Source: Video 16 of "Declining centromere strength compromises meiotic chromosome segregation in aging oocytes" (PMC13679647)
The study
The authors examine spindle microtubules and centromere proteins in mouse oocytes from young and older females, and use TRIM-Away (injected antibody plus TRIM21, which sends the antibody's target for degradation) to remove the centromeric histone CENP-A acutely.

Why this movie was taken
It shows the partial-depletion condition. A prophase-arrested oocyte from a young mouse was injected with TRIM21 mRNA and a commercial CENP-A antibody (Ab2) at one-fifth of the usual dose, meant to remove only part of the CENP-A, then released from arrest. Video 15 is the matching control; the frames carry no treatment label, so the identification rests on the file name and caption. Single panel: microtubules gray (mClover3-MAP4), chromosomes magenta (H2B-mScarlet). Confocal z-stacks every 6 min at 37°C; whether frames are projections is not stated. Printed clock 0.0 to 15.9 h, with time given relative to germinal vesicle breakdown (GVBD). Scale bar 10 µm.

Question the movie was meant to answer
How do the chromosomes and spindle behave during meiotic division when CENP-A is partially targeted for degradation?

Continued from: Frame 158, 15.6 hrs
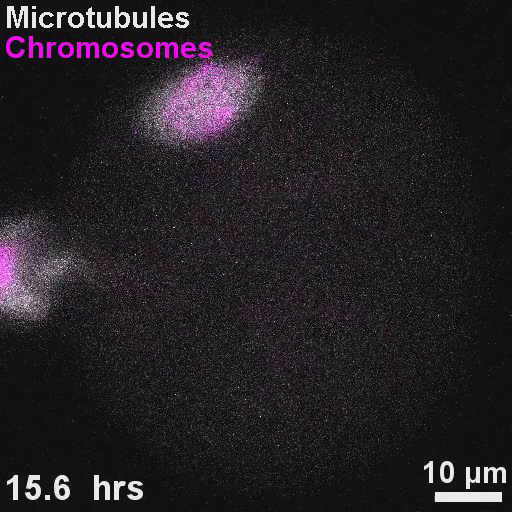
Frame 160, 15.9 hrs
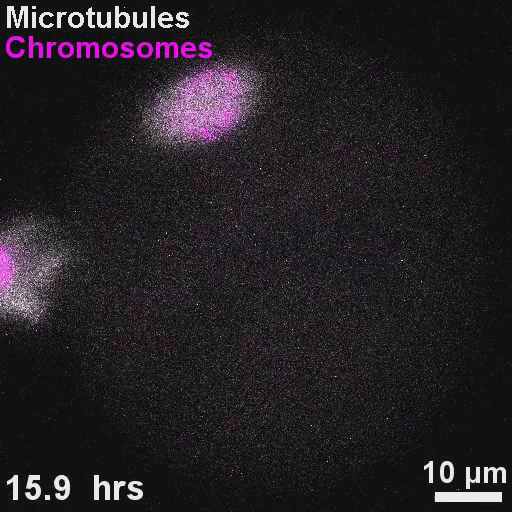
The oocyte ends the recording still in meiosis II, with no second anaphase about 8 h after its first division, as expected for an unfertilized egg under EMI2-dependent arrest. The MAP4 spindle stays near 18-19 µm. In the last image the H2B block reaches 1-2 µm closer to the pole away from the polar body, while the chromosome-free stretch on the facing half keeps its length of about 3 µm. Tilt or a brief chromosome movement could explain this, and a single time point cannot show that the centred barrel has been lost. No tight plate is resolved.

The polar body's microtubule tail retracts by a further 2-3 µm and becomes more diffuse, probably through disassembly with some rotation, while its chromatin slips farther out of the field.

Overall, this oocyte congressed its chromosomes, segregated them in bulk, extruded a polar body and rebuilt a spindle. Partial CENP-A targeting, if effective here, did not block these steps. The early over-elongation exceeds both of the study's control oocytes and resembles the full-dose one, and the final chromosome block is thicker than the plate in the control seen from the side; chromosome number remains untested.

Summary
A mouse oocyte without centrioles builds its spindle around chromatin and from microtubule-organizing centres; kinetochores then link chromosomes to it for segregation. Here, MAP4 foci appeared beside the chromatin by 0.3 h after GVBD and enclosed it by about 1 h. The spindle stretched to over 40 µm by 2.0 h and about 47 µm by 2.5 h with chromosomes scattered along it, then shortened to 31-33 µm by 4.0 h as they congressed. From 4.8 to 7.4 h the spindle moved to the cortex and turned repeatedly, while stragglers left and rejoined an uneven central mass.

Anaphase I began between 7.4 and 7.5 h, probably through separase cleavage of arm cohesin. The sets were at least 25 µm apart by 7.8 h, the midzone pinched by 8.5 h, and a polar body formed. The retained chromosomes stayed condensed and entered a meiosis II spindle by about 9.1 h. No second anaphase followed by 15.9 h, consistent with EMI2-dependent arrest, although a tight plate was never resolved.

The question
With CENP-A partially targeted, the oocyte still built a bipolar spindle, congressed its chromosomes, segregated them in bulk and rebuilt a spindle (4.0, 7.5-7.8, 8.5 and 9.1-9.5 h). The clearest departure from the study's two control oocytes (Videos 3 and 15) is early: the spindle reached about 47 µm with chromosomes dispersed (2.0-3.0 h), against 28-31 µm in controls and about 50 µm in a full-dose oocyte (Video 4). Unlike the full-dose oocyte, whose chromosomes stayed scattered until about 8 h, this one gathered them by 4.0-4.8 h. Its unsteady, thick chromosome mass from 5 to 7 h overlaps Video 15 and is not distinctive.

In meiosis II, the H2B block spans 8-10 µm of an 18-19 µm spindle (14.9-15.9 h), against a 4-6 µm plate in Video 3; an oblique view could add to this, and Video 15 is seen end-on. The full-dose oocyte scatters its chromosomes over longer spindles, so this oocyte looks intermediate. There is one cell per condition, CENP-A is not imaged and chromosomes cannot be counted, so depletion and accurate segregation are unverified.

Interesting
1. The spindle over-extended and then shortened as chromosomes gathered (2.0-4.0 h). Weak kinetochores may fail to oppose antiparallel sliding early; in other work, destabilizing NDC80-microtubule attachments gives excessively long spindles (PMC12214816). Yet the full-dose oocyte also shortened by 4.0 h with its chromosomes still scattered, so shortening need not depend on congression. I am fairly sure of the length change, less of the cause. Measure 3D length and cold-stable kinetochore fibres across CENP-A doses, and test whether inhibiting sliding motors prevents the extension.

2. Anaphase began from a block about 12 µm thick (7.4-7.5 h), whereas Video 15 thinned to 7-9 µm just beforehand and Video 3 to about 10-11 µm. The checkpoint may tolerate imperfect alignment, or weakened kinetochores may signal poorly; tilt could exaggerate the thickness, and the controls differ from each other. Confidence is low to moderate. Image MAD2 with securin or cyclin B1, inhibit MPS1, and count chromosomes in the resulting eggs.

3. The spindle lay nearly parallel to the cortex before anaphase, then turned outward as the sets separated (6.7-7.8 h). Both controls also entered anaphase with markedly oblique spindles, about 60° off the radius, so this probably does not reflect CENP-A loss. The axis and the spindle's path around the cell turned in opposite senses, which argues against in-plane rolling of the whole cell. In other work, actin driven by CDK1 inactivation pushes the spindle into the cortex after anaphase onset (PMC6168559), and that may contribute here. Image membrane and actin, and perturb actin at anaphase onset.

